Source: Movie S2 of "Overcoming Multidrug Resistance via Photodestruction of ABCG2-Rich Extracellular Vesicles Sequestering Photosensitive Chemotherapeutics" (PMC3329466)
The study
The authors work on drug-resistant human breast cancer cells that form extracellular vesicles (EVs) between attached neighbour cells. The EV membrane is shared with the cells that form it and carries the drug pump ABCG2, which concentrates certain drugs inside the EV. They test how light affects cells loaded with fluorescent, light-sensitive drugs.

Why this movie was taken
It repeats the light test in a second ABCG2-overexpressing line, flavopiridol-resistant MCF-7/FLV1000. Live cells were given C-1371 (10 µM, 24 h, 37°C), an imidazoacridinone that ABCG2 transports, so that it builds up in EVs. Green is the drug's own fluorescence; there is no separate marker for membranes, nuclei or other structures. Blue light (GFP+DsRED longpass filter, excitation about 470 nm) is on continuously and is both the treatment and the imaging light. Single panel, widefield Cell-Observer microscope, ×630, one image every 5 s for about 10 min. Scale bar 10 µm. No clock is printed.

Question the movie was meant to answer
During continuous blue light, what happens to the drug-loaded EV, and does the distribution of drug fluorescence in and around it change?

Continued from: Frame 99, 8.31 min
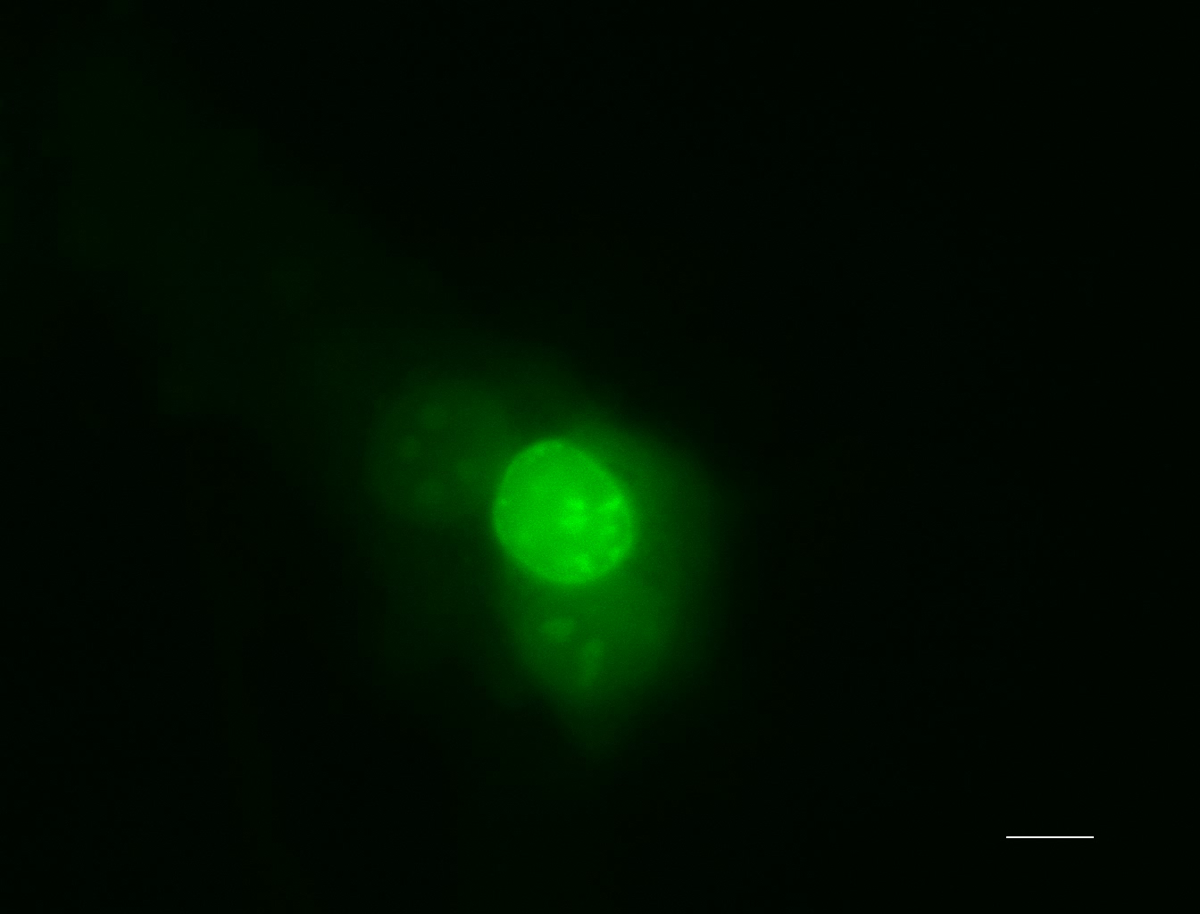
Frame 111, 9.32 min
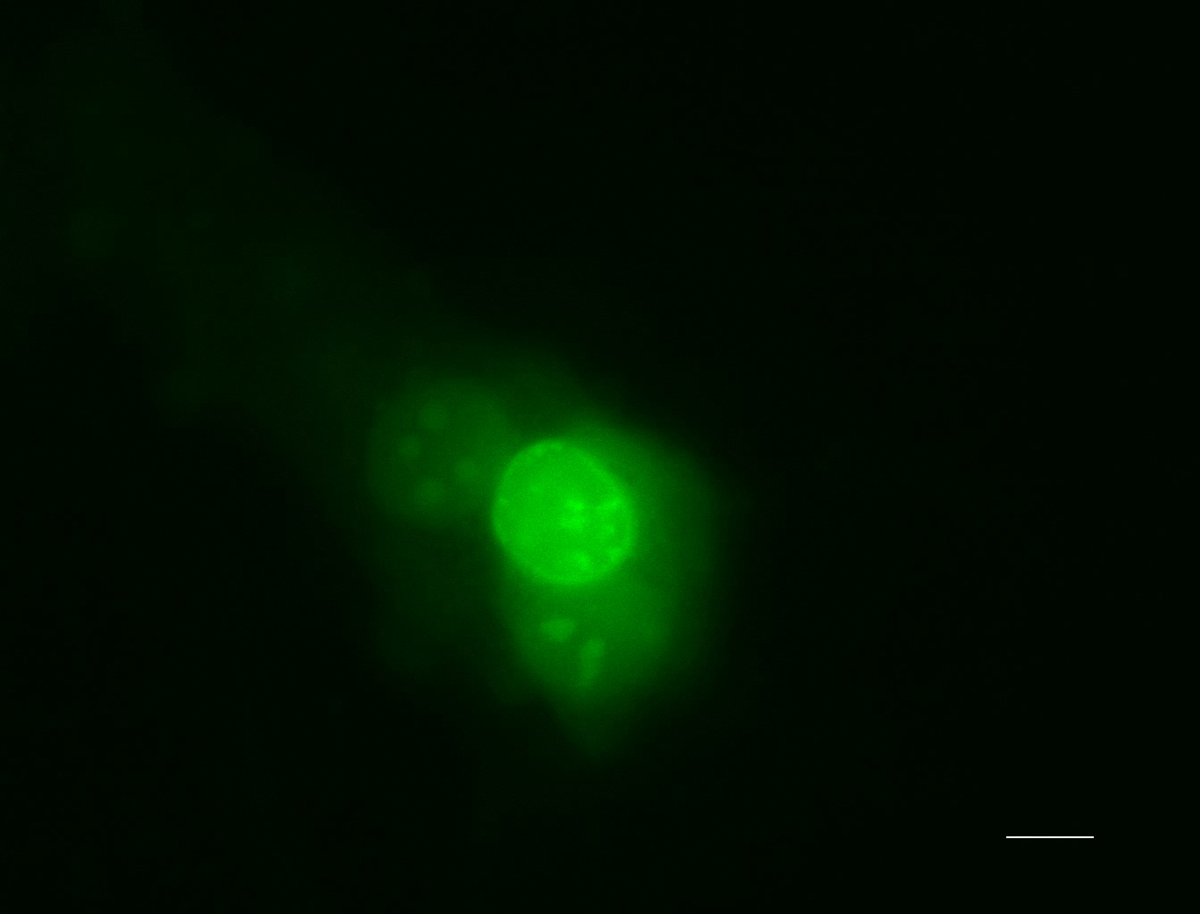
Drug loading of the adjoining cells is levelling off while the EV goes on fading behind an unbroken wall. Much of the cells' apparent brightening comes from the dimming EV, because the display is rescaled as the brightest object fades; against the background both cells gain little. The four bodies in the disc beside the tapered end and the two beyond the broad end stay fixed and easy to see. Stable sites close to equilibrium with a shrinking supply would behave this way, which fits nucleoli in drug-stained nuclei, still without a marker to prove it. Bleaching inside the cells could also offset continuing uptake.

The distant band strengthens slightly and reaches 60 µm or more from the EV, with a few faint spots. It shows no clear front moving outward, so diffusion from this EV alone explains it poorly. Those cells may be losing ABCG2 efflux, releasing drug from their own stores or brightening drug they already held.

The EV remains whole, and its lumen loses roughly another fifth of its signal. The rim now stands out again because the fluid dims more than the wall, as expected if soluble drug leaks or bleaches while bound drug stays; stained cytoplasm beside the wall may add to it.

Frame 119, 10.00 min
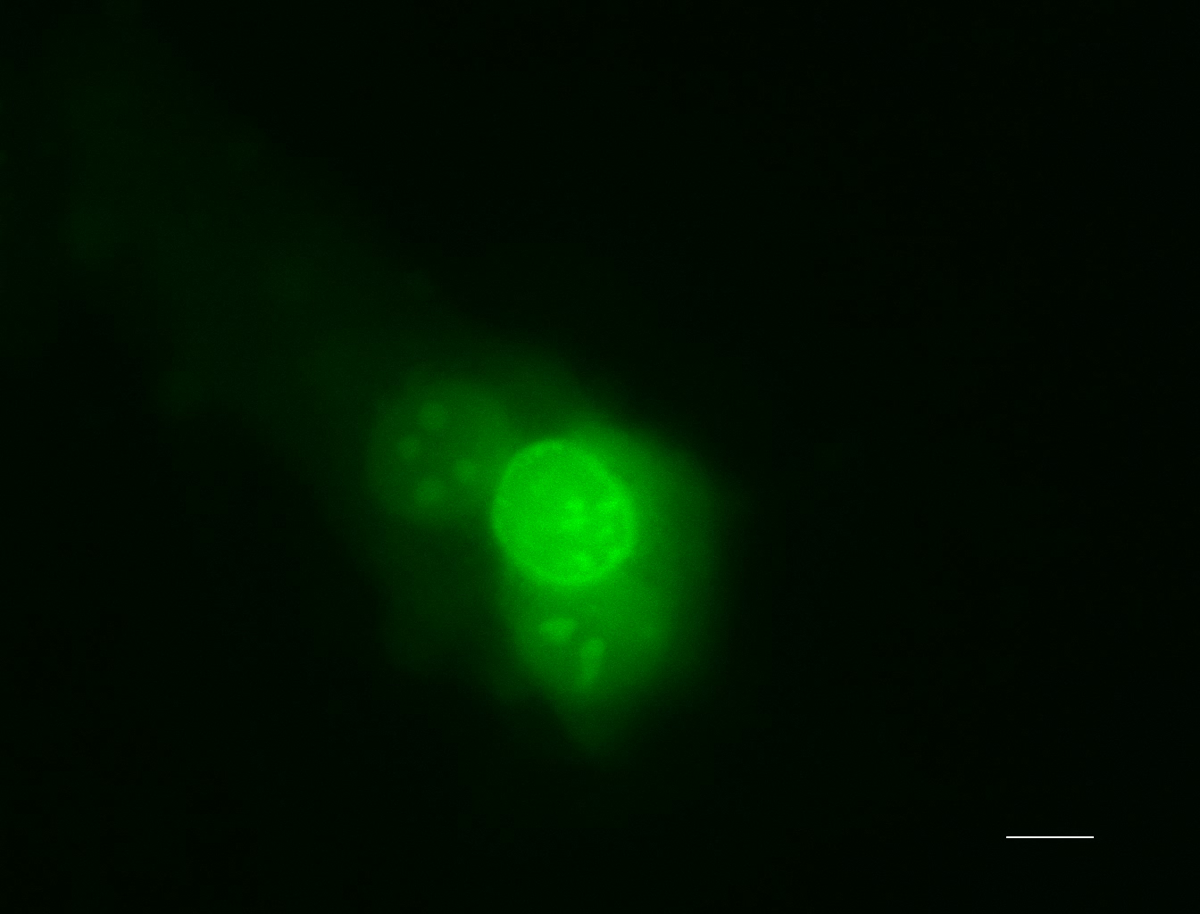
The system is still on the same slow course, with no new event: the neighbouring cells' C-1371 signal creeps up at most slightly, and the EV stays whole with a visible rim and its anchored patches. The four bodies beside the tapered end and the two beyond the broad end stay fixed, as expected if stable binding sites, probably nucleoli, are nearly filled. The distant band of cells changes too little to reveal its drug source.

After 10 min of blue light, then, drug fluorescence is no longer confined to the EV, although the vesicle never visibly burst. Photo-oxidation that makes the wall permeable and impairs ABCG2 best explains early deflation followed by gradual cellular staining. The lumen has lost more than half of its 4.58 min signal, read against the background, and is now only about twice as bright as the cell beyond the broad end, so sequestration is strongly weakened but not abolished. In MCF-7/MR cells treated the same way, the EVs end darker than the cells around them with their outlines intact, so this vesicle may simply be at an earlier stage. Without an unloaded or dark control here, light-induced brightening of drug already inside the cells cannot be excluded, and this movie does not show whether they die.

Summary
Neighbouring MCF-7/FLV1000 cells enclose a sealed EV, and ABCG2 in the shared membrane loads it with C-1371. This shields the cells but concentrates a light-sensitive drug behind one membrane. At 0.00 min the EV was bright and the cells were almost dark. By 0.76 min its lumen had dimmed several-fold, exposing a drug-stained rim and patches. It then lost about 30% of its projected area by about 1.4 min and held its size to about 2 min. By 3.31 min it had partly refilled and its fluorescence had recovered about 2.5-fold from the low point, with no visible burst. Photo-oxidation probably made the wall leaky.

Drug signal appeared in one adjoining cell from about 3.6–3.7 min and in a second from about 4 min. It rose fastest up to about 6 min, then slowed. Over the same period the lumen faded, losing more than half of its signal between 4.58 and 10.00 min. By 8.31 min fixed, nucleolus-like bodies stood out in both cells. A faint band of distant, probable cells also brightened. At 10.00 min the EV was whole, about 16 µm across, and only about twice as bright as the more strongly stained cell. Failing drug retention, with binding inside the cells, fits this best.

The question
The movie answers this largely. The distribution clearly changes: C-1371 fluorescence is almost confined to the EV at 0.00 and 2.03 min, but the cell beyond the broad end reaches about 16% of luminal brightness at 5.85 min, 36% at 8.31 min and nearly half at 10.00 min. The EV dims, shrinks, partly recovers, then fades while its neighbours stain, so a slow loss of containment fits better than rupture. The display is rescaled frame by frame, which hides this fading and exaggerates the late brightening of the cells.

The source of the cellular signal is supported but not proven. The EV's late loss accompanies the cells' gain, as transfer predicts, yet its first loss came before they stained, and bleaching, uptake from medium or light-induced brightening of drug already in the cells could contribute. The companion MCF-7/MR movie with this drug goes further, ending with dark, intact EVs in bright cells. Without dark or unloaded controls, the movie cannot prove that light caused the change, or show ABCG2 failure or cell death.

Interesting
1. The EV deflated and dimmed, then partly refilled and brightened, before much drug reached the cells. Bleaching cannot explain the recovery; released bound drug, relief of quenching or a pH change might. The size change and rebound are fairly certain, the cause is not. Test: fluorescence-lifetime imaging and a luminal pH probe, with dextrans of different sizes and a myosin inhibitor.

2. Four fixed bodies in one cell's smooth disc, and two in the other cell, resemble nucleoli in nuclei. C-1371 may be trapped by nuclear DNA and nucleolar RNA. I am moderately confident; clustered lysosomes remain possible. Test: far-red nuclear, nucleolar and lysosomal markers, and RNase or DNase on fixed cells.

3. A band reaching 60 µm or more from the EV brightened without a clear advancing front. Distant cells may lose efflux or unmask drug they already hold; I am unsure. Test: illuminate only the EV or only those cells, and compare with dark cells, drug-free medium and an ABCG2 inhibitor such as Ko143.

